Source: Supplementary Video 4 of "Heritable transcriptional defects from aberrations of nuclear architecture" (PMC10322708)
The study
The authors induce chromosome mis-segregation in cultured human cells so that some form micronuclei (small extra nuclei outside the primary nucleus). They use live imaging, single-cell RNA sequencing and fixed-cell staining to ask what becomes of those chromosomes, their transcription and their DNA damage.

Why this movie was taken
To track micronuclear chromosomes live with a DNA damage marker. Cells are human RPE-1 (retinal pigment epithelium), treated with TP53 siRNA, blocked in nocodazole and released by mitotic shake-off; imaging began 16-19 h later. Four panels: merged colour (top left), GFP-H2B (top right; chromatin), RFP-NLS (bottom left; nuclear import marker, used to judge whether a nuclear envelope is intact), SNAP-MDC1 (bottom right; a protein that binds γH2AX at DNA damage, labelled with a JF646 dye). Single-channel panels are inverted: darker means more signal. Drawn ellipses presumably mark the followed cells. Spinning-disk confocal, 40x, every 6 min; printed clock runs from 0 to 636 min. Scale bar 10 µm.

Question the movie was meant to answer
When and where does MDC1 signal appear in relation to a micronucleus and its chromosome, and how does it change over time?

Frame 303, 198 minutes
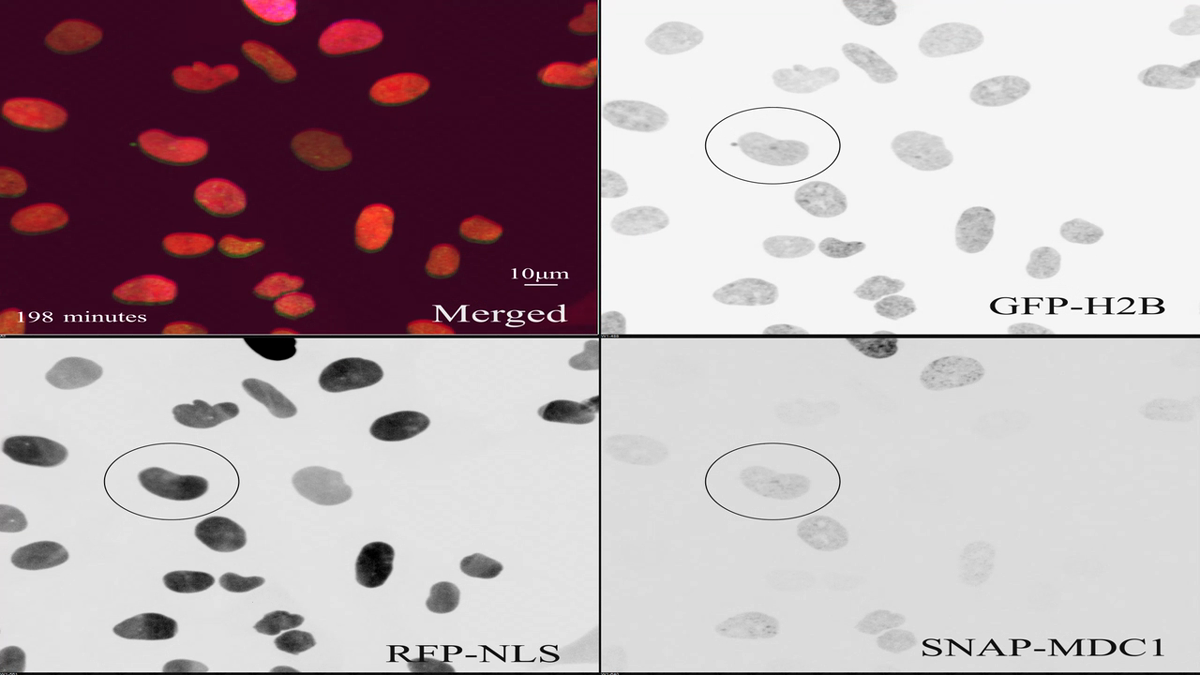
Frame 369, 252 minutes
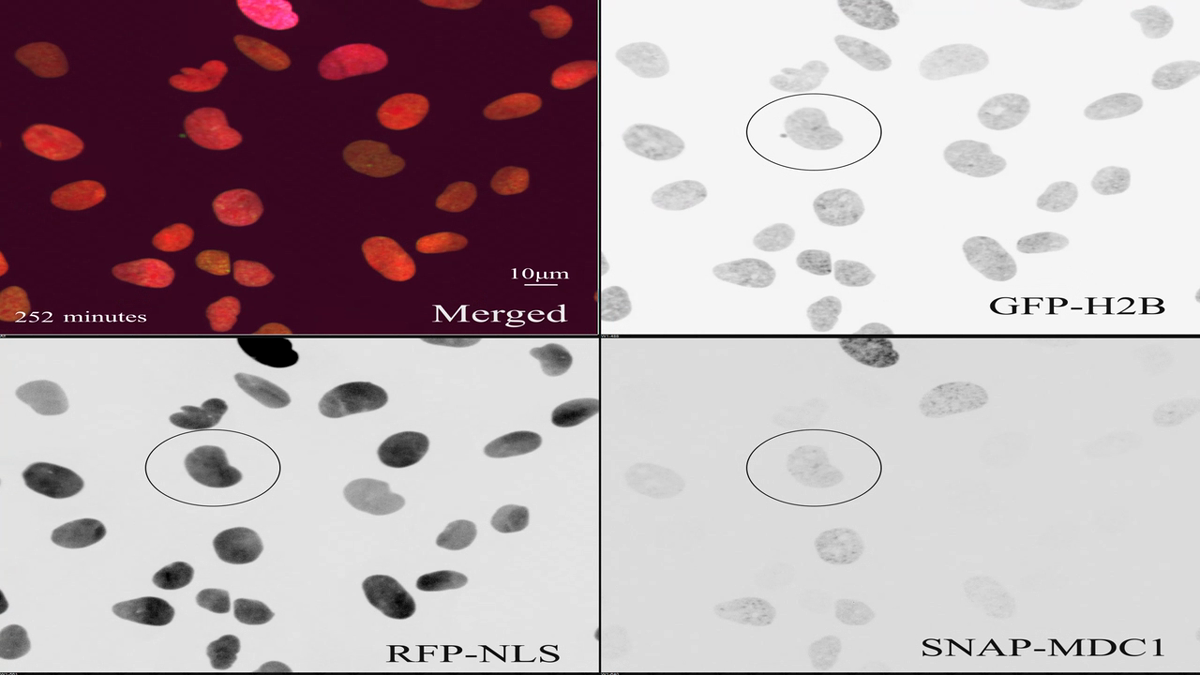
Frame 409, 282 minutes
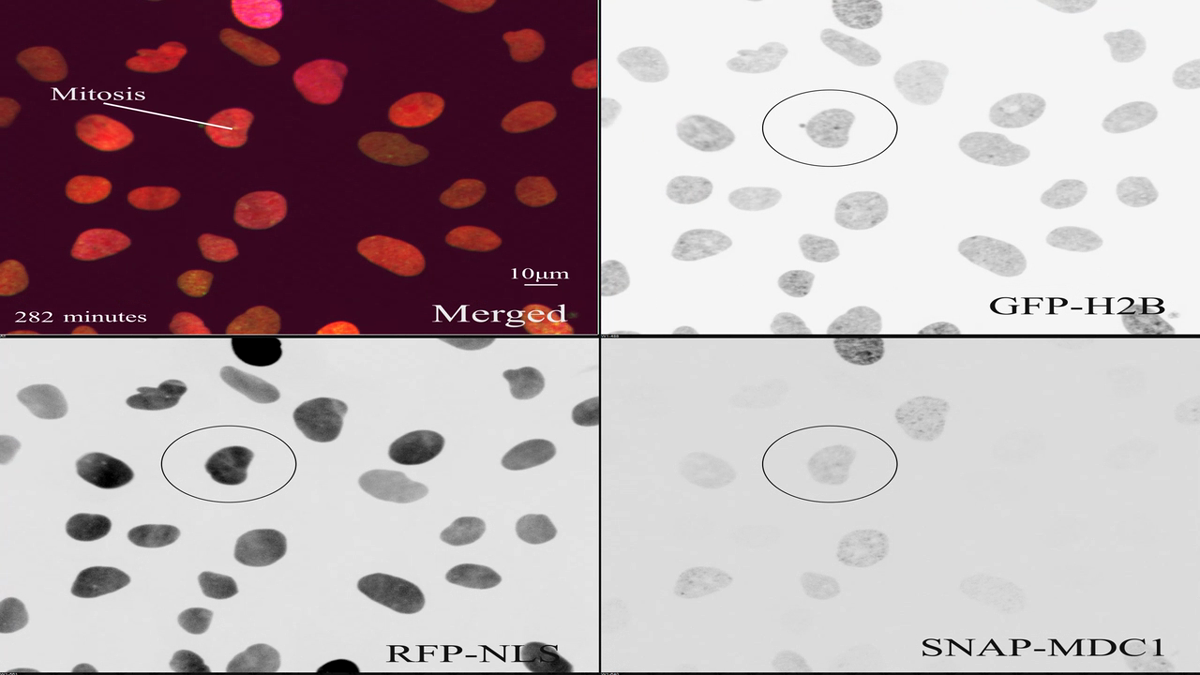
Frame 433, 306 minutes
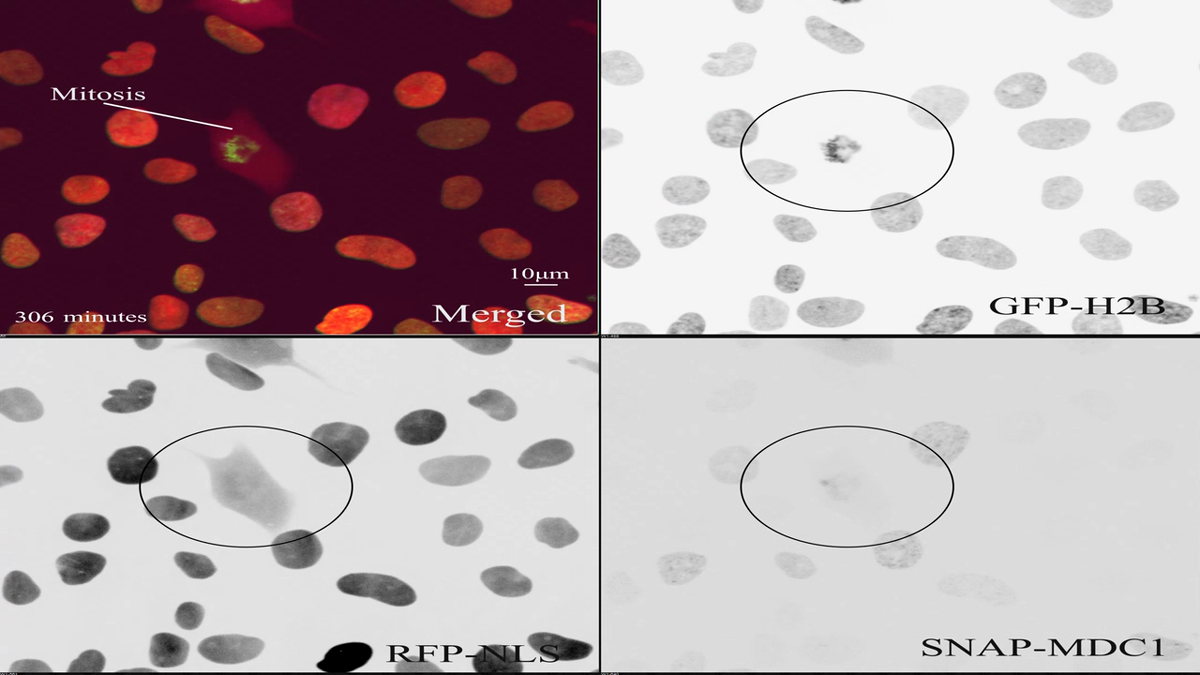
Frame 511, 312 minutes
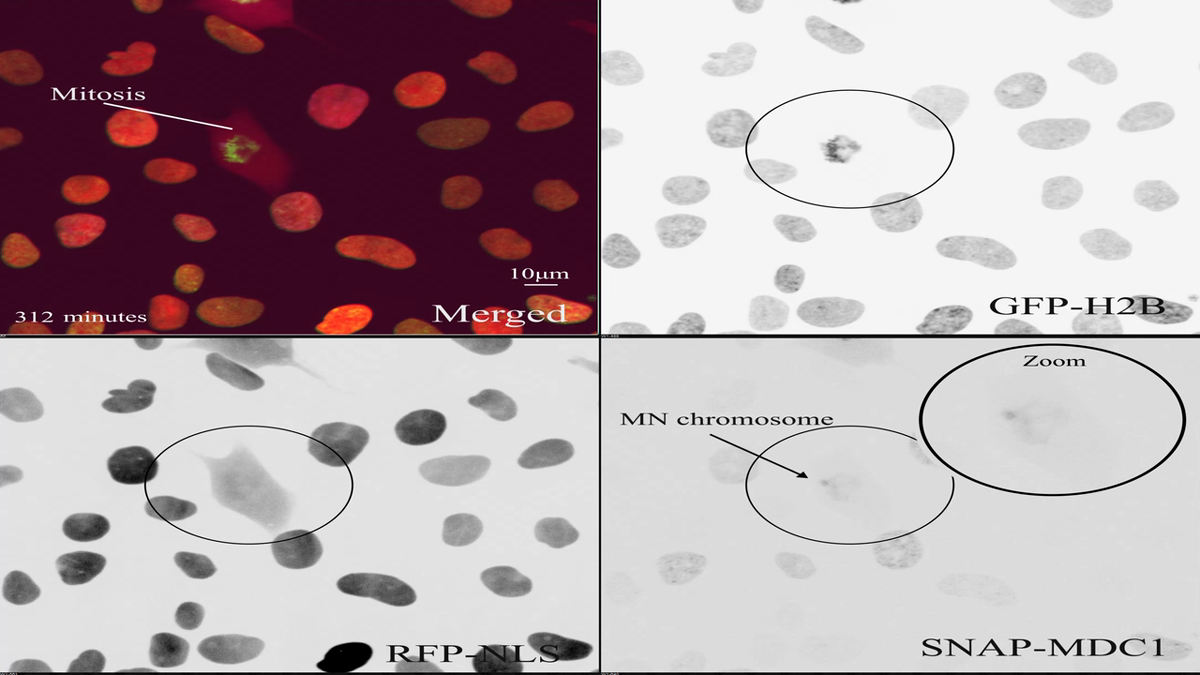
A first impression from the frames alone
MDC1 marks the presumed micronuclear chromosome only after the primary envelope opens, about two hours after micronuclear rupture. Seen: no MDC1 focus on the ruptured micronucleus from 168 to 294 min, nor on the H2B bud at 300. At 306 a spot about three times the level on other chromosomes appears where the bud lay. Inference: either γH2AX was already present while MDC1 was trapped in the primary nucleus, so mitosis reveals hidden damage, or breaks arise abruptly at mitotic entry, for example by processing of incompletely replicated DNA. The two mechanisms differ in when damage happens.

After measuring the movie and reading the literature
Damage marker reaches stray chromosome only at mitosis
In 3 of 3 filmed cells a DNA-damage-binding protein stayed in the main nucleus while a broken mini-nucleus sat unmarked beside it, and lit up a stray chromosome only when the main nucleus opened for division; the authors already report and explain this.

The decisive test of when the damage arises, a gammaH2AX measure in the ruptured micronucleus before mitosis, cannot be run on these movies. What follows is about when MDC1 appears, not when DNA breaks.

A micronucleus is a small nucleus around a stray chromosome. Its envelope often breaks in interphase. MDC1 binds the damage mark gammaH2AX, so one might expect it on the chromosome after rupture. The first reader saw none until the primary nucleus opened.

Seen: this order holds in 3 of 3 cells, one per movie, all chosen by the authors as examples. In Video 4 the import marker leaves the micronucleus between frames 187 and 195 (printed 168 min). In 23 of 23 later time points MDC1 over the micronucleus is 0.3 to 2.7 grey levels, against 16 to 24 in the primary nucleus. At 300 min the primary nucleus leaks RFP but retains MDC1, and the bud is unlabelled. At 306 min a spot of 38 appears, 2.9 times the chromosome median; held frames make this one measurement. It dips to about 20 at metaphase, then marks one daughter at 62 to 70.

In Video 5, 41 of 52 time points before breakdown were tracked and all lie within 2.7 standard deviations of background; the signal then jumps from 1.7 to 12.5 in 3 min. In Video 6, 3 of 27 sampled interphase values exceed 3, none sustained; one body then goes 1.2, 7.3, 22.9 in successive time points. The other shows no focus, but its H2B dims at the same time, so focus may be to blame.

Inferred: the cause is access. In the one cell filmed through rupture, the intact micronucleus holds about 15% of the primary MDC1 level, like its share of RFP-NLS, and both fall on rupture. The remaining MDC1 is locked in the primary nucleus until mitosis (about 0.88). Hidden earlier damage is likely (about 0.65), because ruptured micronuclei carry lesions in interphase elsewhere. New mitotic damage may add to it, as reported for intact micronuclei; the two-step labelling in Video 6 leaves room for that.

The source paper already says this. Its text states that SNAP-MDC1 was not visible on micronuclear chromosomes in interphase, presumably because it was sequestered, and labelled some after envelope breakdown. The Video 4 legend says the chromosome is decorated only during mitosis, and Extended Data Fig. 9c appears to show this cell. Extended Data Fig. 8e links micronuclear chromosomes to gammaH2AX bodies without MDC1 timing. Only my numbers are new, so interest is low.

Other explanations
1. New breaks at mitotic entry. For: PMC7347108 reports about 10-fold more damage on chromosomes from intact micronuclei after mitotic entry, with mitotic DNA synthesis; two-step labelling in Video 6. Against: ruptured micronuclei already carry lesions in interphase. As sole cause about 0.2; as contribution about 0.5. The test (gammaH2AX fixed just before breakdown, or a cytoplasmic probe) cannot be run on these files.
2. Micronuclear chromatin cannot bind MDC1 until mitosis (H2AX loss or chromatin change). No evidence here; about 0.05.
3. Focus, drift, bleaching, display or splicing artefact. Against: H2B stays detectable on the micronucleus, primary MDC1 does not bleach before mitosis in Video 4, repeats in two movies with other display settings, held frames identified. About 0.02.
4. The spot is not the micronuclear chromosome. For: 6-min gap in Video 4. Against: in Videos 5 and 6 a separate H2B body itself lights up. About 0.03.

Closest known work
Nearest: PMC10322708 (source, opened): same cell, same observation, same sequestration explanation. Left as new: only my numbers (2.9-fold, 138 min, 3-6 min labelling).
PMC7347108 (opened): damage on micronuclear chromosomes rises about 10-fold at mitotic entry with mitotic DNA synthesis, the reader's second mechanism; differs in using intact micronuclei and not MDC1.
PMC10307639 (opened): CIP2A and TOPBP1 form puncta on lesions in ruptured interphase micronuclei, followed live through breakdown, without need of MDC1; gammaH2AX used as one rupture marker. A cytoplasm-accessible factor already marks lesions before mitosis; it is not the proposed gammaH2AX probe.
PMC10937182 (opened): review of MDC1, TOPBP1 and CIP2A at ruptured micronuclei.
PMC7177644 (not opened, abstract): MDC1 import by KPNA2.

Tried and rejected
Three tracking runs failed or drifted onto the primary nucleus or a drawn ellipse; only checks are used for the Video 4 micronucleus. My first Video 6 measure missed the focus and was replaced by a check. The Video 5 gap was re-tracked and only partly closed. After breakdown the Video 5 trackers hopped between spots, so no growth rate is claimed. A faint MDC1 patch near the top of Video 6 frames 1 and 21 was not resolved; in both frames it seemed off the micronuclei. Using labelling speed to separate old from new damage was rejected: 3-6 min sampling cannot do it, and Video 6 takes two steps.

